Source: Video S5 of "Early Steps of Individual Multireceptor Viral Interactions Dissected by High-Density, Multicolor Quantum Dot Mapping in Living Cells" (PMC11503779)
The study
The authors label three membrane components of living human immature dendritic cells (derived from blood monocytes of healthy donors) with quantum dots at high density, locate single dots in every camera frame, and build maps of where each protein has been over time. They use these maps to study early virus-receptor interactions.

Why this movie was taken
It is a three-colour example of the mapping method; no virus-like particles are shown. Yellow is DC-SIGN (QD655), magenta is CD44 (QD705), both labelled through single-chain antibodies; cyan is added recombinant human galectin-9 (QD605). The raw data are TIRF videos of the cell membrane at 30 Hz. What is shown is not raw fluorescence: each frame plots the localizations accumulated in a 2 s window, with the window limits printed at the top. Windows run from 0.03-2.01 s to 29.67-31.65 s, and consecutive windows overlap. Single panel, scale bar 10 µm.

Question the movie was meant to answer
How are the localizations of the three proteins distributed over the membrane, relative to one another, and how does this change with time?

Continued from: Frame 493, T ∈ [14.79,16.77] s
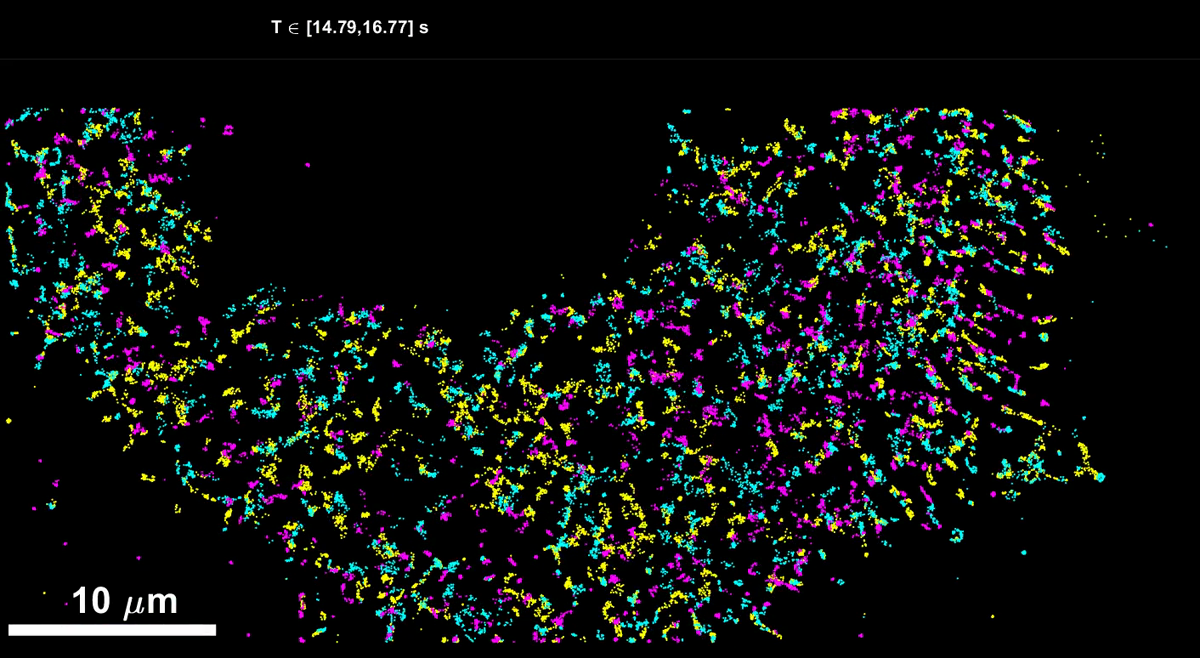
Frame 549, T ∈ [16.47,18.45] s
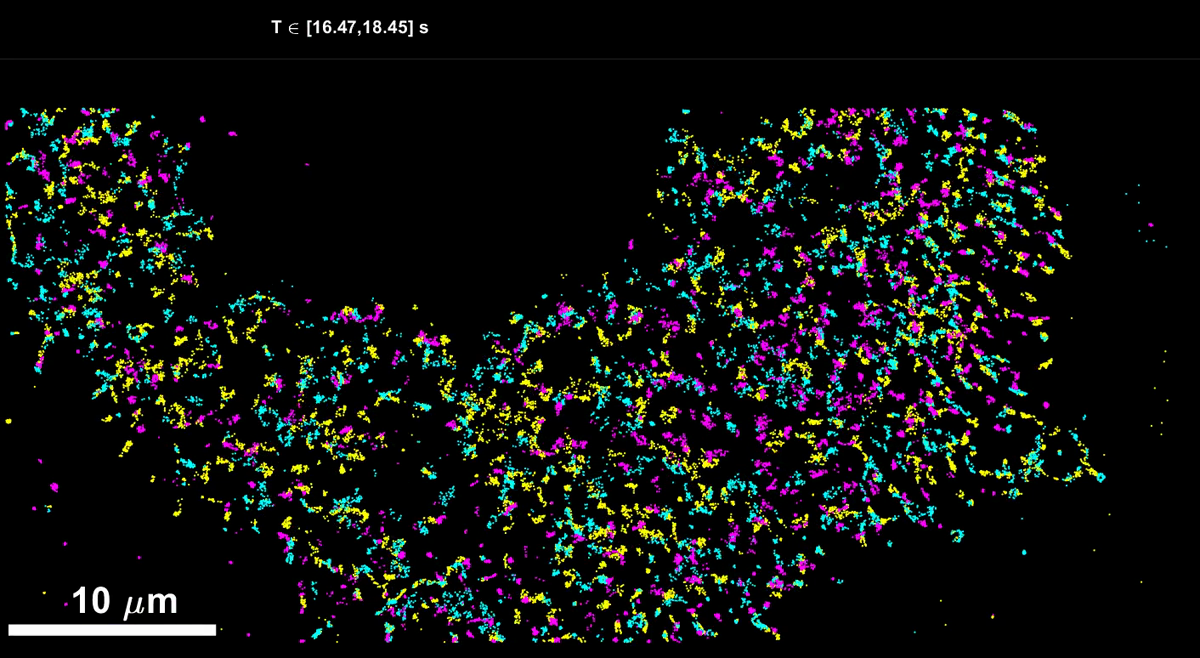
The dendritic cell's galectin-9 thins at one loosely explored site and gathers at another within about 2 s. Low in the fanned lobe, its 2 to 3 µm patch breaks into smaller clumps by mid-interval. In the middle of the lobe, where its band had been, galectin-9 spreads into a loose patch about 3 µm across, with CD44 clumps nearby but little matching overlap. A few mobile dots could trace either shape, but this mid-lobe zone has stayed rich in galectin-9 through many independent windows, so some local retention there is likely.

Low in the central region, DC-SIGN's elongated strands break into shorter patches, so any shared channelling there was short-lived. The sparse area above them stays nearly free of DC-SIGN, with little CD44 or galectin-9. The unvisited patch inside the concave edge also remains open, even as DC-SIGN loosens its lower strip and marks more of the upper border. More than 16 s of persistence with changing neighbours strengthens the case for lifted membrane or a cortical barrier.

At the outer corner, DC-SIGN's straight segments give way to a DC-SIGN/galectin-9 loop 2 to 3 µm wide, again consistent with a lasting protrusion resampled by different molecules.

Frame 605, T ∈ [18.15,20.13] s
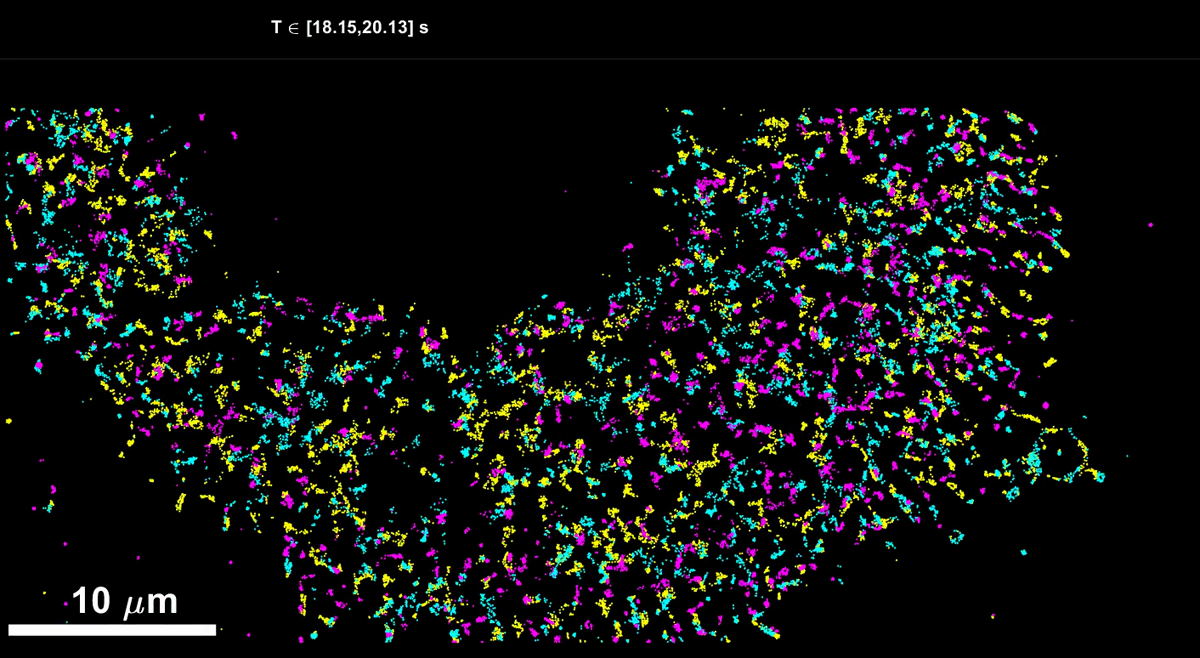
Some CD44 now lines up along narrow routes in the dendritic cell's fanned lobe. Midway through the interval it forms two short strips, each about 2 µm long and lying nearly at right angles, where it had been in separate clumps, and both last to the end. The amount of CD44 there does not rise, so this is a rearrangement rather than recruitment. Together with the elongated CD44 paths seen earlier lower in the lobe, it suggests a mobile CD44 pool, possibly steered by cortical actin, beside more confined CD44.

Galectin-9's mid-lobe patch loosens into smaller clumps and begins to thin late in the interval. Galectin-9 also builds up as a sparse spray about 2 µm wide at the nearby concave edge, with little DC-SIGN or CD44 inside it; this need not be the same dots.

At the outer corner, the loop persists into this almost independent window and becomes rounder, with DC-SIGN tracing much of its outer side and galectin-9 the rest. That suggests a rim both can follow. The unvisited patch inside the concave edge also stays open.

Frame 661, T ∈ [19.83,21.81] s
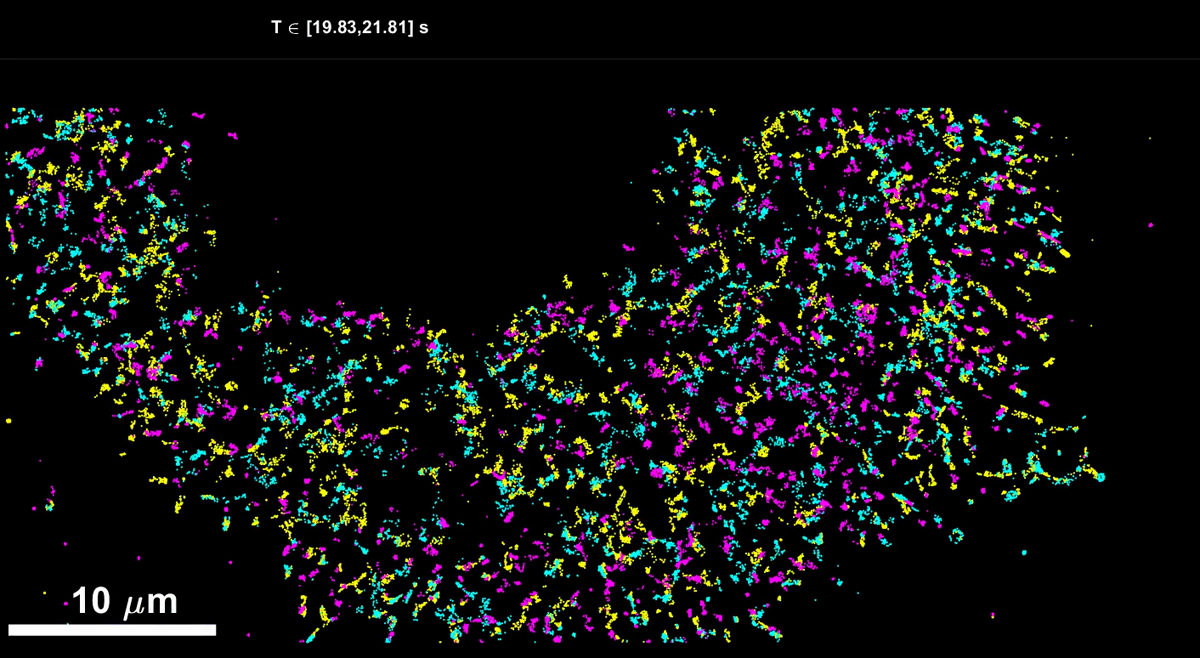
The dendritic cell's CD44 loses its narrow routes within about a second: the two strips lying at right angles in the fanned lobe break up by mid-interval, leaving separate clumps and looser scatter nearby. If cortical actin steered them, CD44 used those tracks only briefly. A few mobile dots crossing the area would look the same, so these strips are weak evidence for a lasting channel.

In the central region, a loose DC-SIGN patch gives way to a mixed DC-SIGN/galectin-9 column 4 to 5 µm long, beside sparsely visited membrane. It takes shape around mid-interval and lasts to the end. A membrane fold or cortical boundary could align both, without requiring galectin-9 to bridge them.

At the outer corner, the loop opens as its upper outer side empties, while DC-SIGN and galectin-9 still trace the lower side to the tip. The protrusion probably remains, with part of its rim unsampled. The unvisited patch inside the concave edge also stays open, again favouring a local physical cause.

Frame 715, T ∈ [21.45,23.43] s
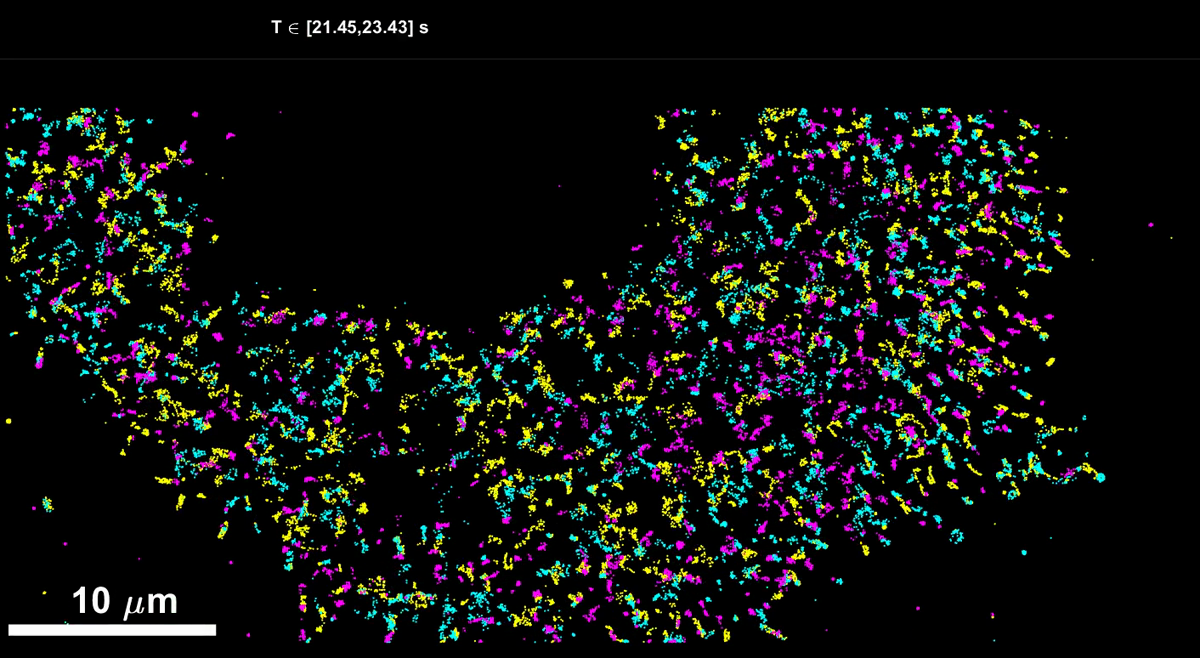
CD44 is exploring more freely in the middle of the dendritic cell's fanned lobe. Around mid-interval its localizations spread into a loose patch 2 to 3 µm across that lasts to the end, while neighbouring CD44 clumps stay compact. Galectin-9 fills a loose patch along its lower side, with only partial overlap, so crosslinking by galectin-9 is possible but not needed. A few CD44 molecules that are untethered, or briefly released from the cortex, would explain the spread equally well.

CD44 also enters the outer-corner protrusion in the second half of the interval, on the lower path that DC-SIGN and galectin-9 already trace. One dot would suffice, but three differently labelled molecules on one route favours membrane shape over a receptor-specific interaction. Nearer the lobe's inner side, DC-SIGN gathers late into a loose patch about 2 µm wide mixed with galectin-9, a local encounter whose durability is still untested.

In the central region, the DC-SIGN/galectin-9 column breaks up, leaving a shorter mixed remnant, which weakens my idea of a fold there. The sparse membrane beside it nevertheless stays sparse. The unvisited patch inside the concave edge and many edge-directed tracks also persist.

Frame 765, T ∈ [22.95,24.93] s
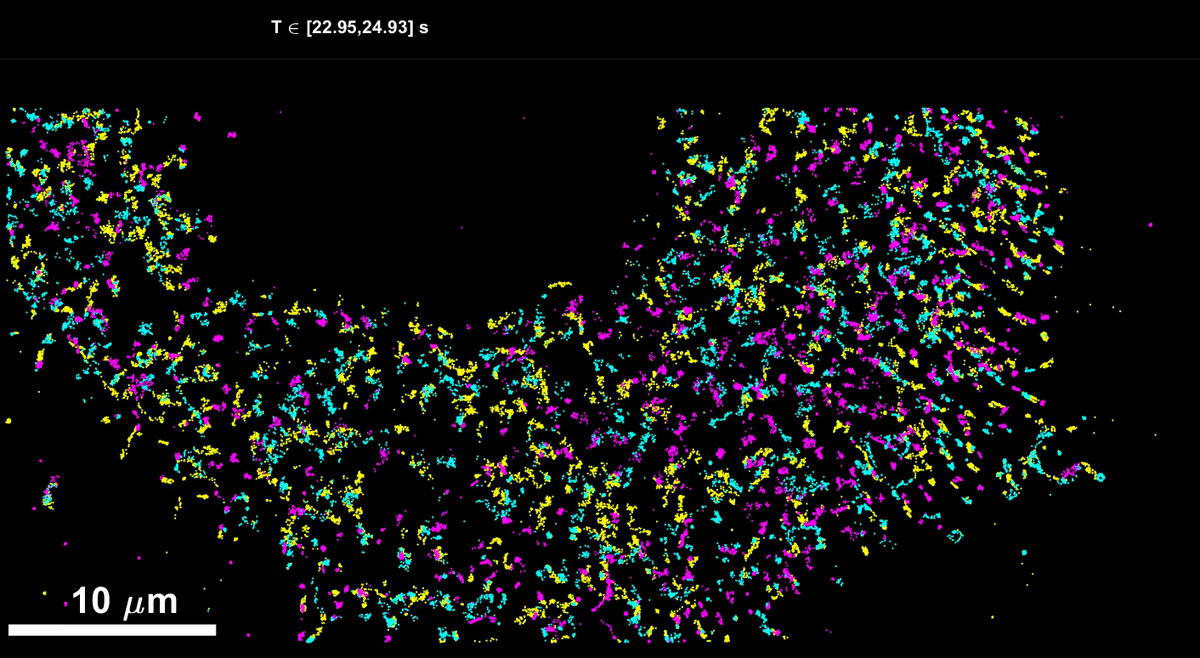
CD44 stays in the dendritic cell's outer-corner protrusion and spreads about 1 µm along the path toward its tip. It entered in the previous window, which shares only 0.48 s with this one, and the plotted area it covers grows by more than half, over a route still traced by galectin-9 and DC-SIGN. One or a few dots would suffice, but CD44 held on the same line for seconds again favours membrane shape over a receptor-specific interaction.

In the middle of the fanned lobe, the loose CD44 patch shrinks to compact clumps in the second half of the interval, so that free exploration lasted only a few seconds. Temporary trapping could explain it, as could mobile dots leaving or blinking. The DC-SIGN/galectin-9 patch nearer the inner side lasts most of the interval, then thins, without proving bridging.

Between the central region and the lobe, DC-SIGN builds roughly parallel strands about 2 µm long from mid-interval, with an elongated CD44 path just below, perhaps through shared cortical channelling. The unvisited patch inside the concave edge persists.

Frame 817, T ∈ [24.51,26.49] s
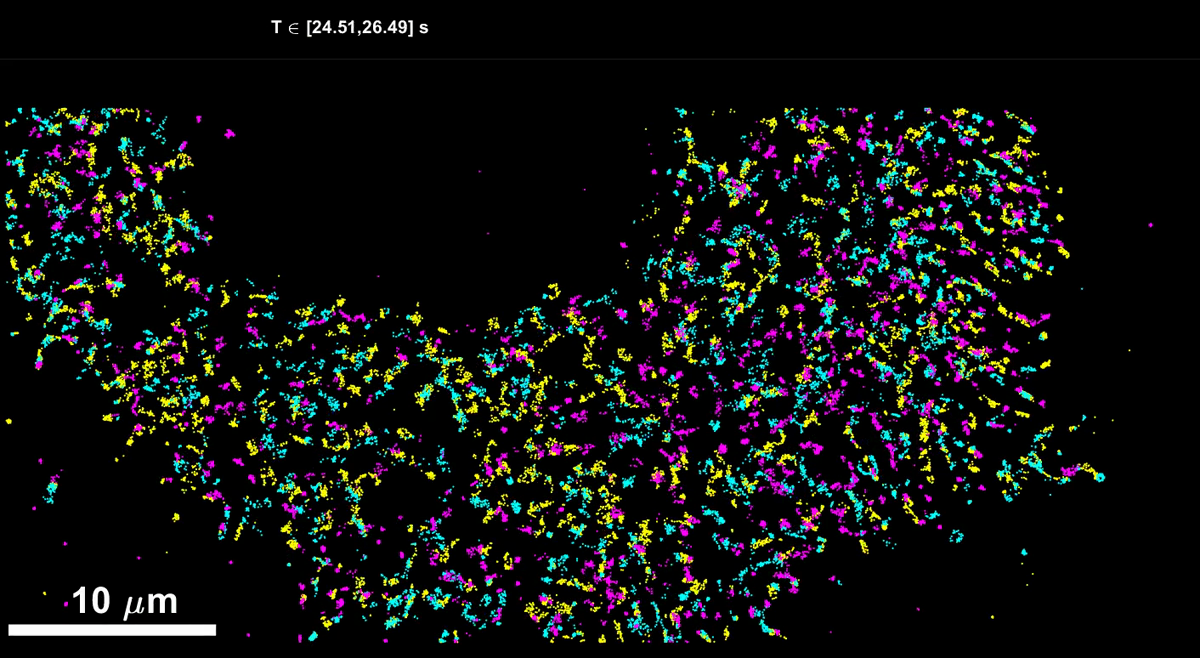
Galectin-9 and DC-SIGN now trace a broken ring about 3 µm across near the inner side of the dendritic cell's fanned lobe. Around mid-interval, galectin-9 forms an arch, DC-SIGN continues it down the far side, and earlier DC-SIGN patches within it thin out. The ring lasts to the end, with a sparse interior. Its two species mostly occupy different arcs, so a shared boundary, such as a fold or cortical obstacle, explains it better than galectin-9 bridging DC-SIGN. A chance alignment of a few dots remains possible until it outlasts this window.

Toward the fanned margin, loose DC-SIGN localizations give way to a strip about 3 µm long, probably another narrow diffusion route. By contrast, the elongated CD44 path between the central region and lobe breaks into clumps, weakening the case for lasting channelling there.

At the outer corner, DC-SIGN, CD44 and galectin-9 still mark the path to the tip. The unvisited patch inside the concave edge also remains open.

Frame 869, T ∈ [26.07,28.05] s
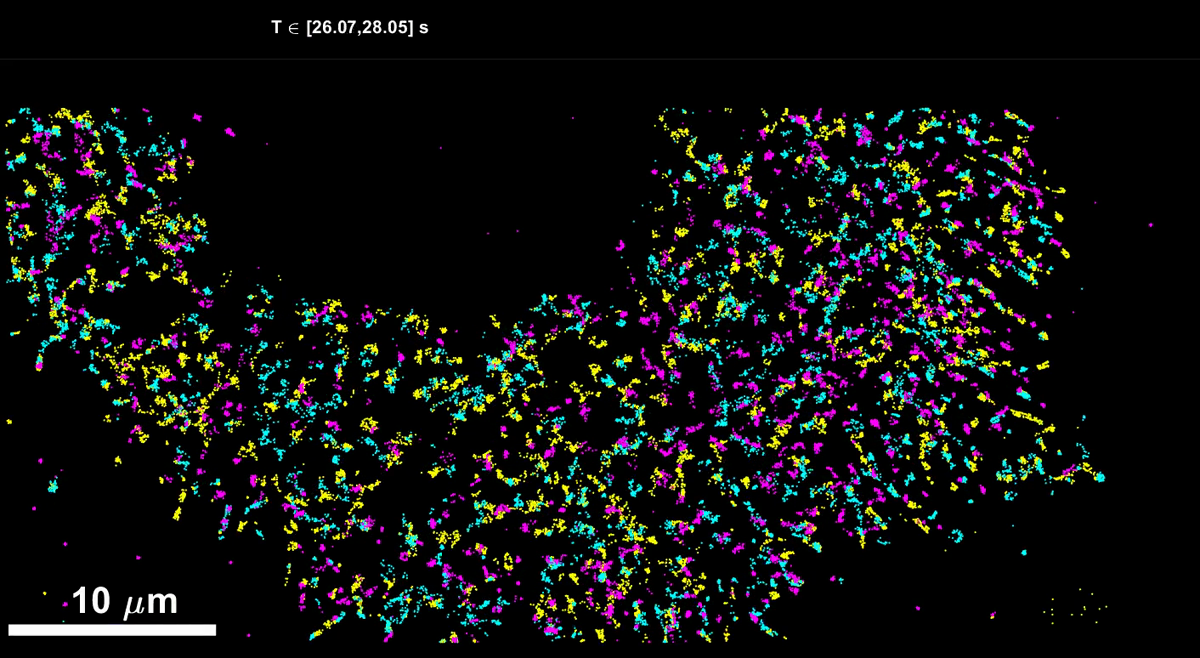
The dendritic cell's DC-SIGN and galectin-9 give up the broken ring near the fanned lobe's inner side. Galectin-9's arch and part of DC-SIGN's far side hold beyond mid-interval, but by the end only scattered arcs and a mixed remnant remain. The ring therefore survived barely into a nearly independent window, weakening the shared-boundary explanation: a few dots passing through would suffice, although a fold could remain unsampled. Just below it, the two species form a mixed band about 3 µm long by mid-interval, which then thins, another brief encounter that does not require bridging.

Toward the fanned margin, the 3 µm DC-SIGN strip breaks up by mid-interval, while edge-directed tracks nearer the edge persist. Durable guidance thus seems stronger at the periphery, perhaps through actin or membrane folds. On the outer-corner path, galectin-9 thins and CD44 shrinks to about half, while DC-SIGN takes over more of the line, so the route again outlasts its users.

At the base of the left arm, an empty patch that began opening in the last few windows widens to almost 3 µm, as if membrane there were lifting or molecules had drifted out. The unvisited patch inside the concave edge stays open.

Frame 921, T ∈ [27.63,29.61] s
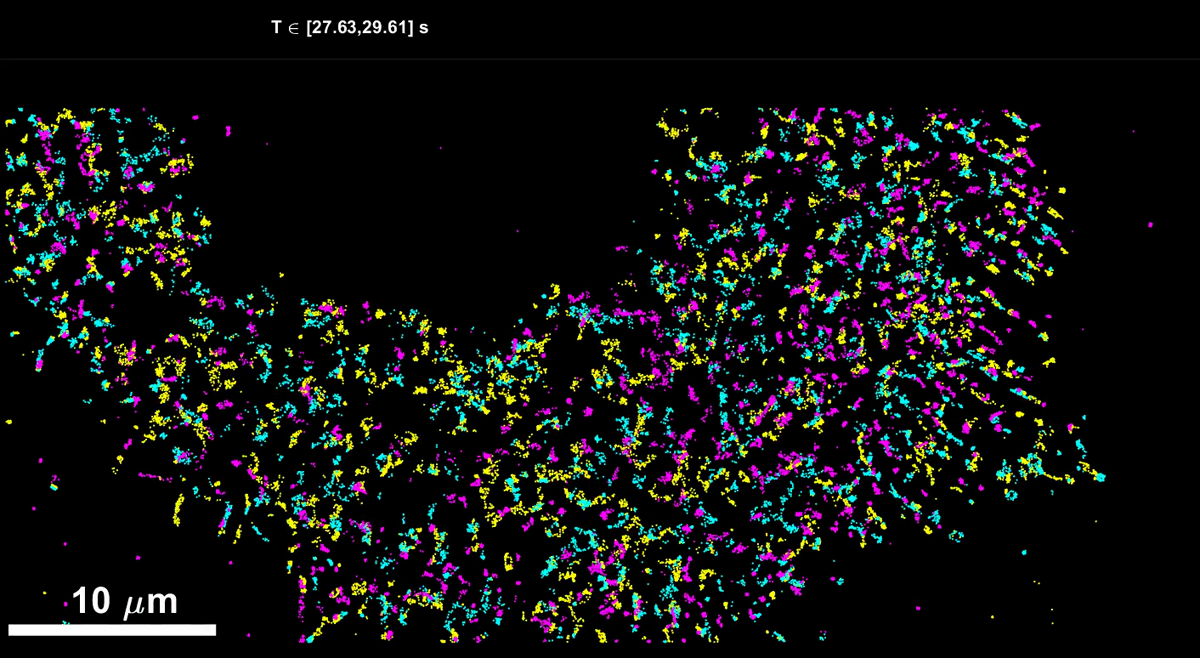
CD44 now follows a narrow route where the dendritic cell's central region meets the fanned lobe, just inside the concave edge. Scattered clumps there join by mid-interval into a strip 2 to 3 µm long that lasts to the end. Galectin-9 continues the line end to end above the unvisited patch, with little overlap. A fold or cortical boundary could guide both, and crosslinking is not needed, though a few dots passing by chance would look similar. The patch itself stays open, as it has since the first window almost 30 s ago, through changes of neighbours.

Deeper in the lobe's inner side, galectin-9 tightens into a column about 3 µm long, also by mid-interval, with little DC-SIGN or CD44 along it. It lasts to the end, but similar routes have lapsed within seconds.

At the outer corner, CD44 leaves the lower path after about 5 s on it, and DC-SIGN now traces most of that path with only a short break near the tip. Galectin-9 marks the upper outer side, and a CD44 clump sits beyond it. This again suggests that visitors change faster than the protrusion. Many edge-directed tracks persist, and the empty patch at the left arm's base stays close to 3 µm wide.

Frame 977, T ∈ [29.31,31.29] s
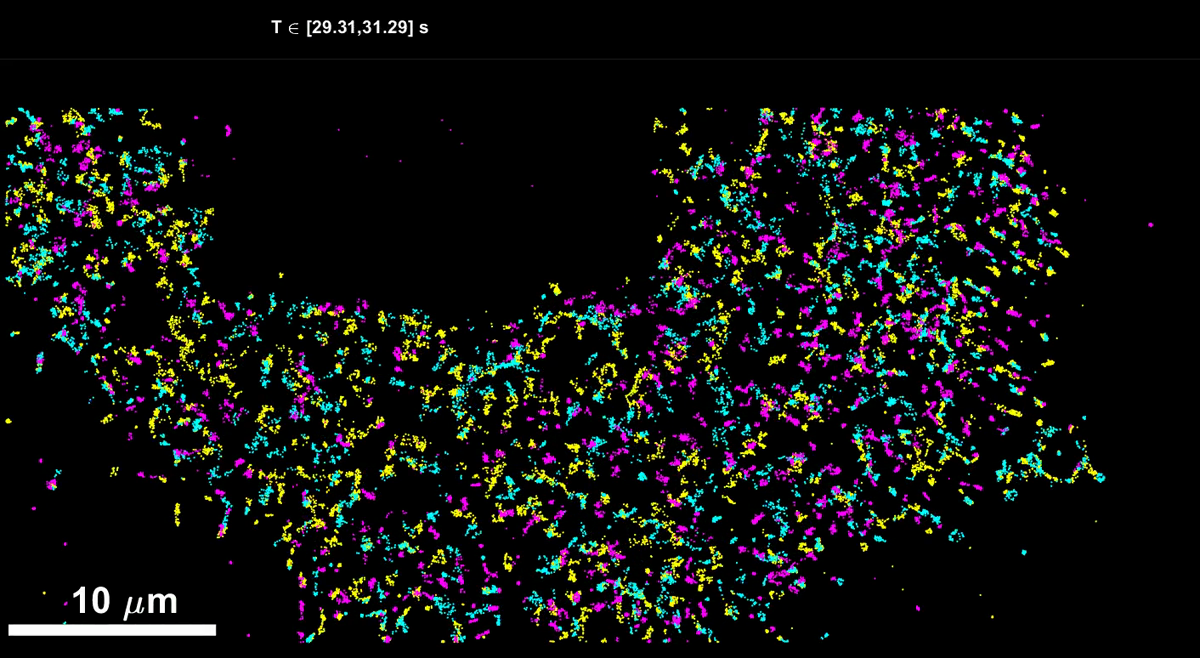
DC-SIGN takes over part of the border of the dendritic cell's unvisited patch inside the concave edge, forming an arch about 3 µm long across its top late in the interval. CD44's neighbouring strip holds for much of the interval, then scatters, so its alignment with galectin-9 was brief. The gap stays open, narrower from side to side, still favouring lifted membrane or a cortical barrier.

Deeper in the lobe's inner side, galectin-9's column outlasts most earlier routes, spreading more loosely without losing galectin-9, while DC-SIGN extends its line upward. End-to-end use with little overlap suggests shared guidance by a fold or cortex, or chance, more than bridging.

At the outer corner, DC-SIGN, with some galectin-9 and a little CD44, fills in the curved path to the tip, again supporting a protrusion that outlives its visitors. At the left arm's base, DC-SIGN gathers beside the empty patch, which shrinks to about 2.4 µm. In the central region, DC-SIGN has returned to the area it left about 15 s earlier, so that withdrawal was reversible. Overall, the three species remain interspersed: encounters turn over in seconds, while a few membrane features persist.

